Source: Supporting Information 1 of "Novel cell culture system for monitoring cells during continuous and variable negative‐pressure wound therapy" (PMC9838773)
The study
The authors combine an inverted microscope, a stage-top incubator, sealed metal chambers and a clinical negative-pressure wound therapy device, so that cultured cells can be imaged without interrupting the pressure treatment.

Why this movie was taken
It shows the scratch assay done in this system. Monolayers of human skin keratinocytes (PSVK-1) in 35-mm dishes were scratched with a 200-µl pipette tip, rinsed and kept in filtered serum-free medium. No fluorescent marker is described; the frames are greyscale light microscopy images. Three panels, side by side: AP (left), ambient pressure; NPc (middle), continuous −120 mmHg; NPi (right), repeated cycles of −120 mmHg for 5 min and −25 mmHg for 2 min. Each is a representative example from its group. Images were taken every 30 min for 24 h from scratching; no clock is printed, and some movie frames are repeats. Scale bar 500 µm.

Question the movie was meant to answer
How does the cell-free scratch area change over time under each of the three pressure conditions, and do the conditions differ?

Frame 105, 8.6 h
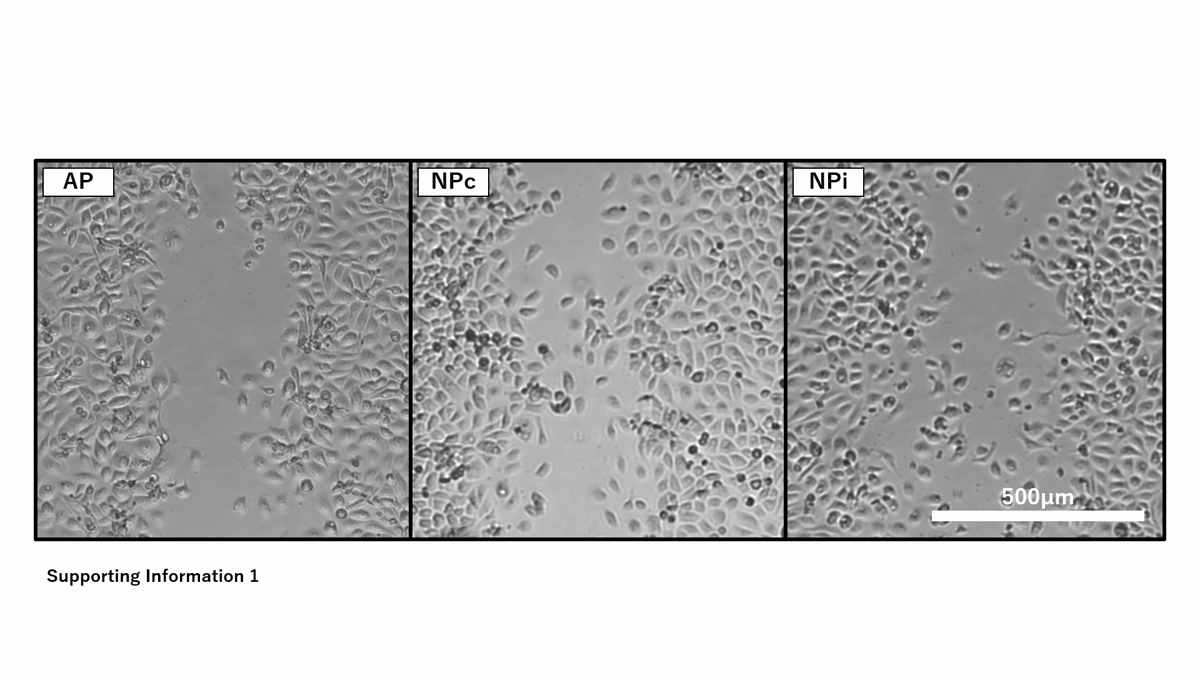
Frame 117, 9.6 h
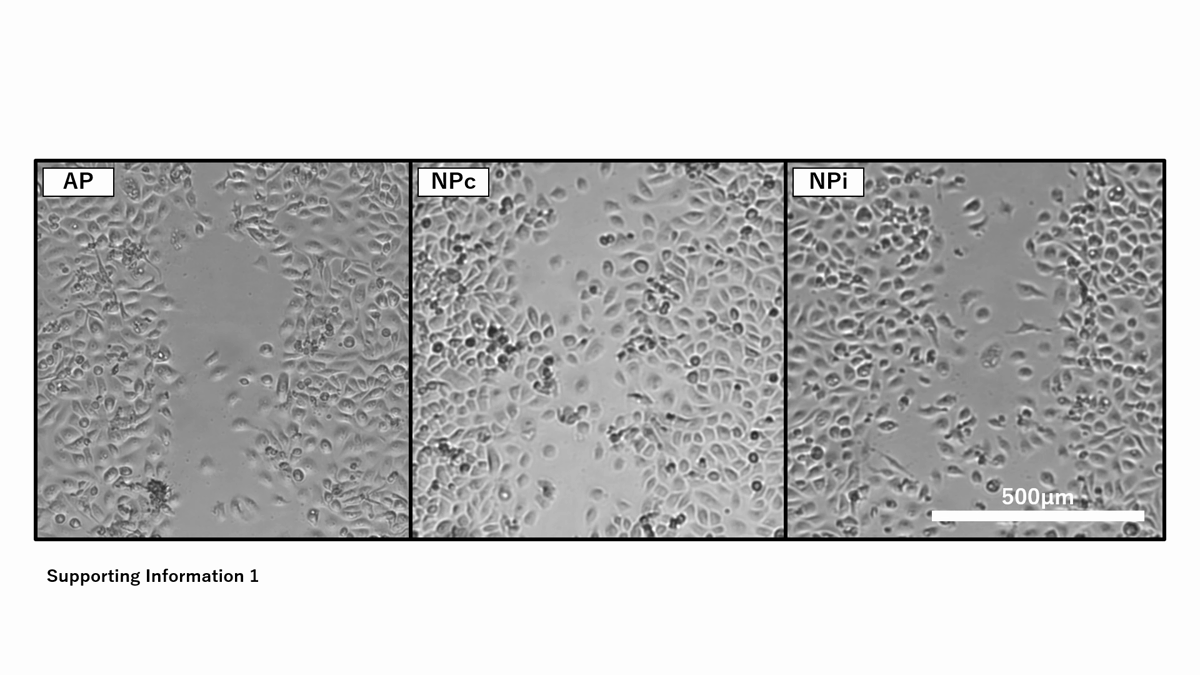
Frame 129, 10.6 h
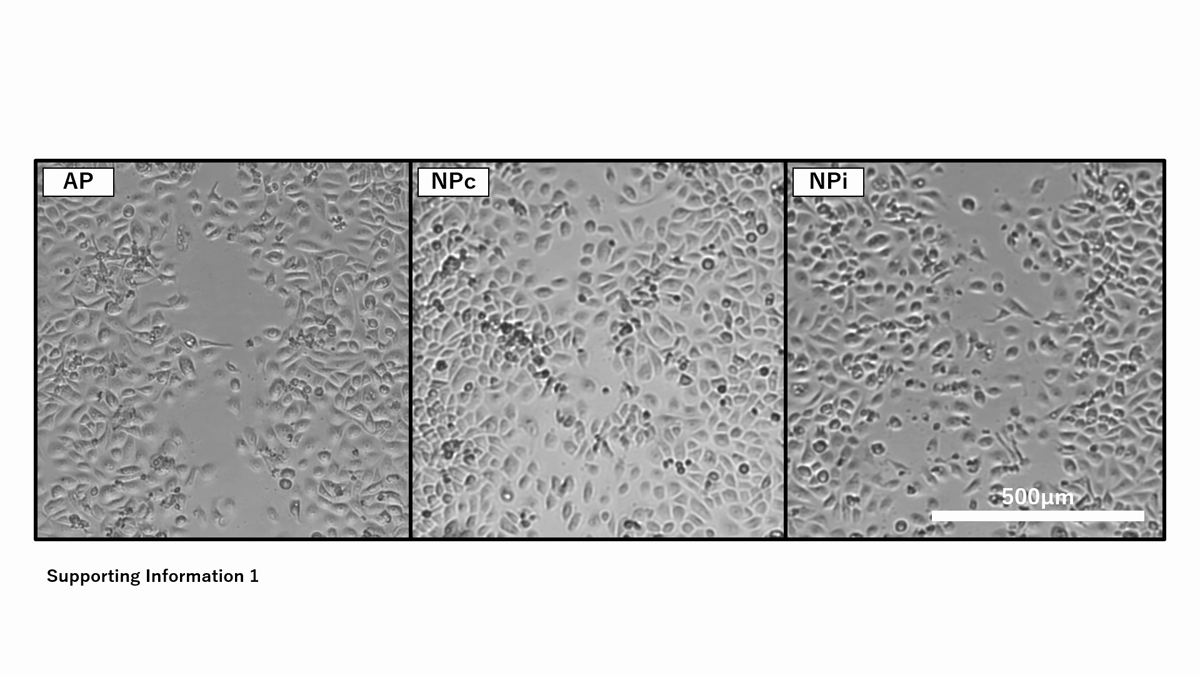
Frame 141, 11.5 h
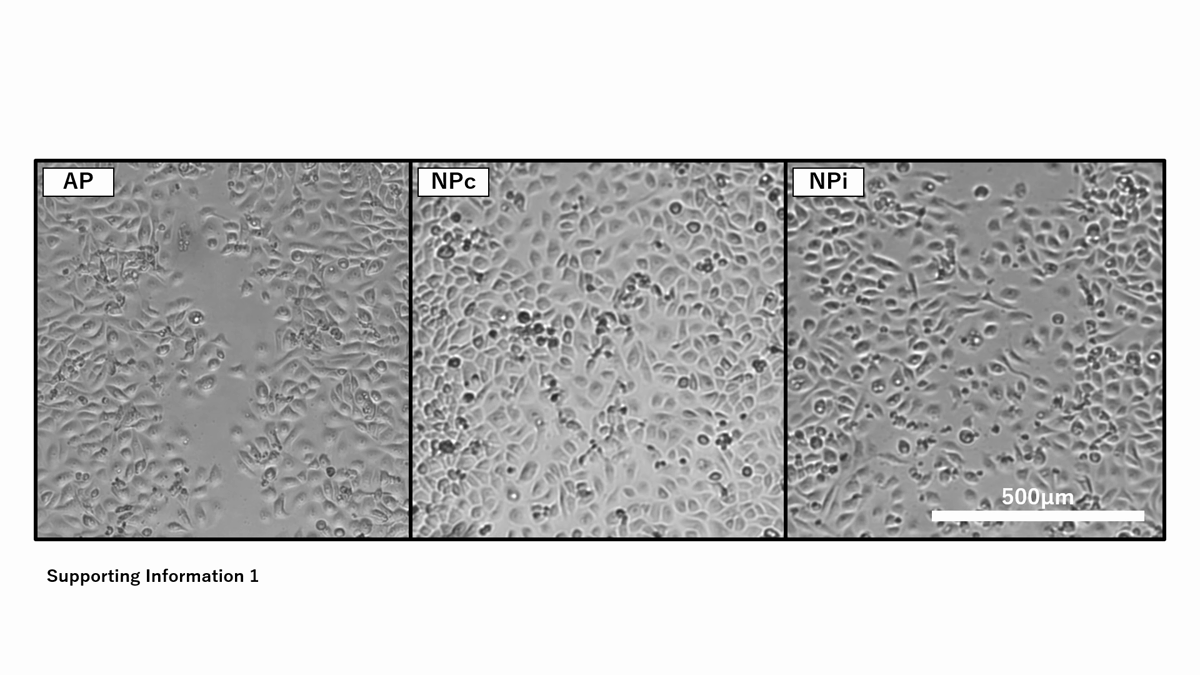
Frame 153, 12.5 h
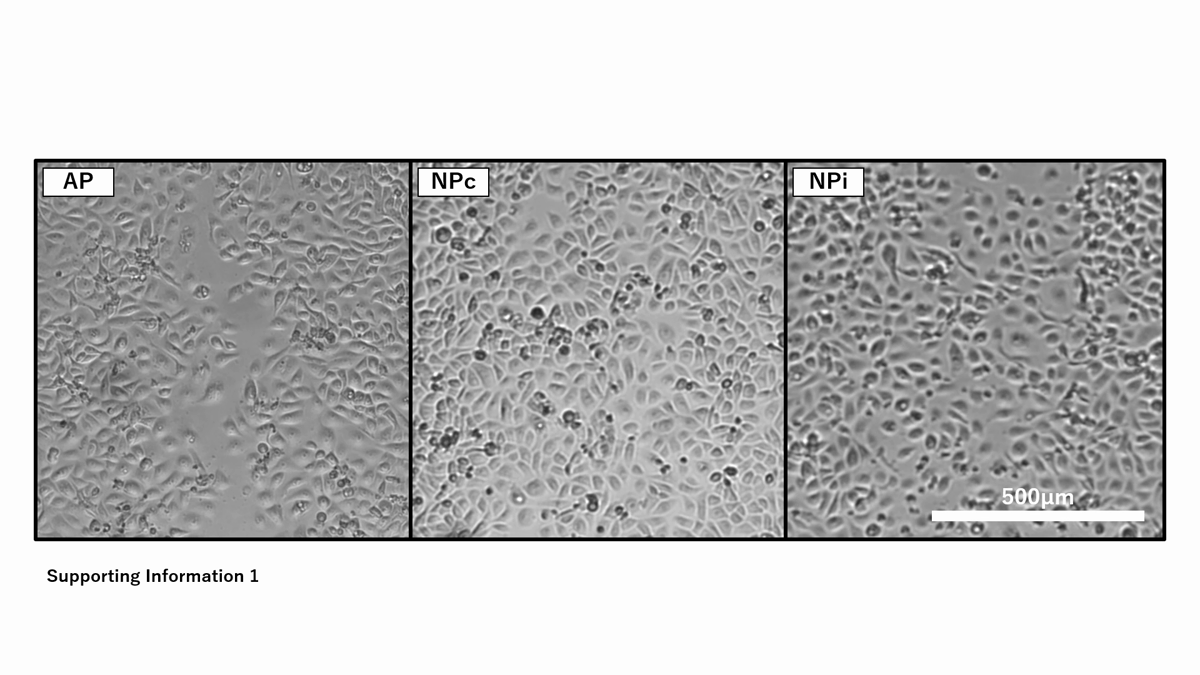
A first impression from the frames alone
Bright-centred bodies ride in the NPc layer for many hours, suggesting large vacuoles, cell-in-cell structures or trapped bubbles. Seen: several round bodies with a bright centre stand out against the dark rounded cells. The mid-height one can be followed from about 11.5 to 19.9 h and barely moves while its neighbours rearrange. The low one can be followed from about 8.2 to 16.4 h and shifts by roughly 90 µm toward the former wound. The mid-height body neither divides nor flattens, then is gone at 20.5 h, close to where a broad flat cell has just become an unusually large sphere. These bodies are not described in the notes. Inference: a large fluid vacuole, a cell engulfed by a neighbour (entosis), a dying swollen cell, or a microbubble formed under suction could each look like this. The disappearance may be vacuole collapse, completed degradation or coincidence.

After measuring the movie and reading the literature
Skin cells carrying large vacuoles in every panel
In a scratch assay a few skin cells carry a large bright vacuole-like compartment for hours: of four followed under steady suction, one swelled and its cell collapsed and one shrank while its cell stayed in the sheet, and similar cells also occur at normal pressure.

Labels, z-stacks and replicate fields would be needed to identify these bodies; none exist here, so cause and identity stay untested. The bodies themselves are real: 4 of 4 were found in NPc, and 2 of 4 could be tracked cleanly. They are better described as compartments carried by cells than as objects riding in the layer. The movie has 49 time points and the panel is steady after about 10 h.

The mid-height body was followed in every image from 11.5 to 19.5 h and moved only about 40 µm. Its bright area rose from 13 to 53 pixels by 17.5 h, roughly 10 to 19 µm across. It does not simply vanish: at 20.0 h a dark, shrunken, tailed body is in its place and breaks into debris over two hours. I infer that the carrier died. The large sphere nearby is separate.

The low body is visible from about 5.5-6 h in a compact migrating cell. It travels about 90 µm toward the former wound between 8.5 and 16 h, as the reader said. Its bright part bends into a crescent as neighbours crowd in, then shrinks, while its carrier remains a polygonal cell in the sheet. Bubbles and dust do not do this. The other two bodies have unclear fates.

Similar cells are present in 3 of 3 panels. At ambient pressure a cell with paired bright spots is seen from 12 to 19.5 h, and its neighbour gains a bright spot and then turns into dark blebs. Suction is therefore not needed. It may still change their frequency: in 90 shuffled crops I scored 2 of 30 AP, 4 of 30 NPc and 5 of 30 NPi as positive. I recognised the NPc bodies, sharpness differed, and the method missed the known AP pair; the automatic count reverses with contrast scaling. One field per condition cannot decide this.

The best reading is an occasional vacuole-like compartment, fluid-filled or holding an engulfed cell or corpse; a swollen dying cell remains a rival for the mid body. A microbubble is nearly excluded.

The source paper plots wound area, pressure and medium loss and does not describe these bodies; all four figures were opened, and the text mentions only floating dead-cell debris. The nearest known work is on phase-lucent vacuoles and methuosis, with reversible giant vacuoles and entosis in adherent epithelia. What is left is a small description: two contrasting fates, one example of each among four bodies.

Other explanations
1. Engulfed live or dead cell (entosis, efferocytosis): about 0.25, inside the broad class above. For: round rim, dark eccentric cap, mid and low bodies first seen beside dark rounded cells or debris. Against: no engulfment step, inner nucleus or host nucleus resolved in 4 of 4 bodies.
2. Rounded or swollen dying cell without a true vacuole: about 0.20. For: mid body ends as debris. Against: 8 h persistence with slow enlargement; low carrier joins the sheet while its spot shrinks.
3. Suction microbubble: about 0.03. Against: present in AP, crescent deformation, travel with a cell, dark cellular debris where the mid body was.
4. Dust, lens dirt or ordinary rounded cells at another focus: about 0.05, mainly for the two fainter bodies. Against, for mid and low: each moves and deforms individually while neighbours stay in the same focus.
5. Negative pressure raises their frequency (compatible with 1 or 2, so not part of the sum): about 0.2. For: shuffled count AP 2, NPc 4, NPi 5 of 30 crops each; raw automatic count the same order. Against: contrast-scaled count reverses it, sharpness differs, one field per condition, known AP pair missed.
6. The 20 h disappearance linked to the neighbouring sphere: probably coincidence; sphere at lower left, remnant separate at upper right.

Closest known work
Nearest: PMC4329815 (opened by passages), review of macropinosome-derived large phase-lucent vacuoles and methuosis. Same: phase-lucent vacuoles by time-lapse, death can follow. Differs: induced by Ras or compounds, multiple vacuoles, in the passages read mostly glioblastoma, identified with tracers. PMC11542918 (opened by passages): giant single vacuoles in matrix-detached MCF-10A cells after actin disruption, broken up on re-adhesion. Same: single large vacuole, reversible. Differs: trigger, and reported for lines from secretory tissues. PMC5505699 (opened by passages): mitosis-driven entosis in adherent epithelial cells, most inner cells die. Same possible geometry; shown there with labels in bronchial and breast cells. PMC5342458 (opening only): vacuolization is well known and often accompanies death. Left as new: only the description in a PSVK-1 scratch assay, with one example of each fate. No paper on vacuoles in keratinocytes under negative pressure was found.

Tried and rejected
The first tracker drifted off the mid and low bodies; a check replaced it and its image strips verify mid to 19.5 h and low to 16 h. In a check the 'between' track started wrongly and is discarded, as are low-body points after 16 h. AP area tracking is noisy; only its images are used. The automatic count includes gaps between cells; in its own positive control one of seven known positions failed (between body at 13 h, brightness 12.9). The shuffled count was added on review; it leans toward more under suction, but does not settle frequency. An earlier wording that the bodies are not specific to suction is narrowed to: suction is not needed for them.

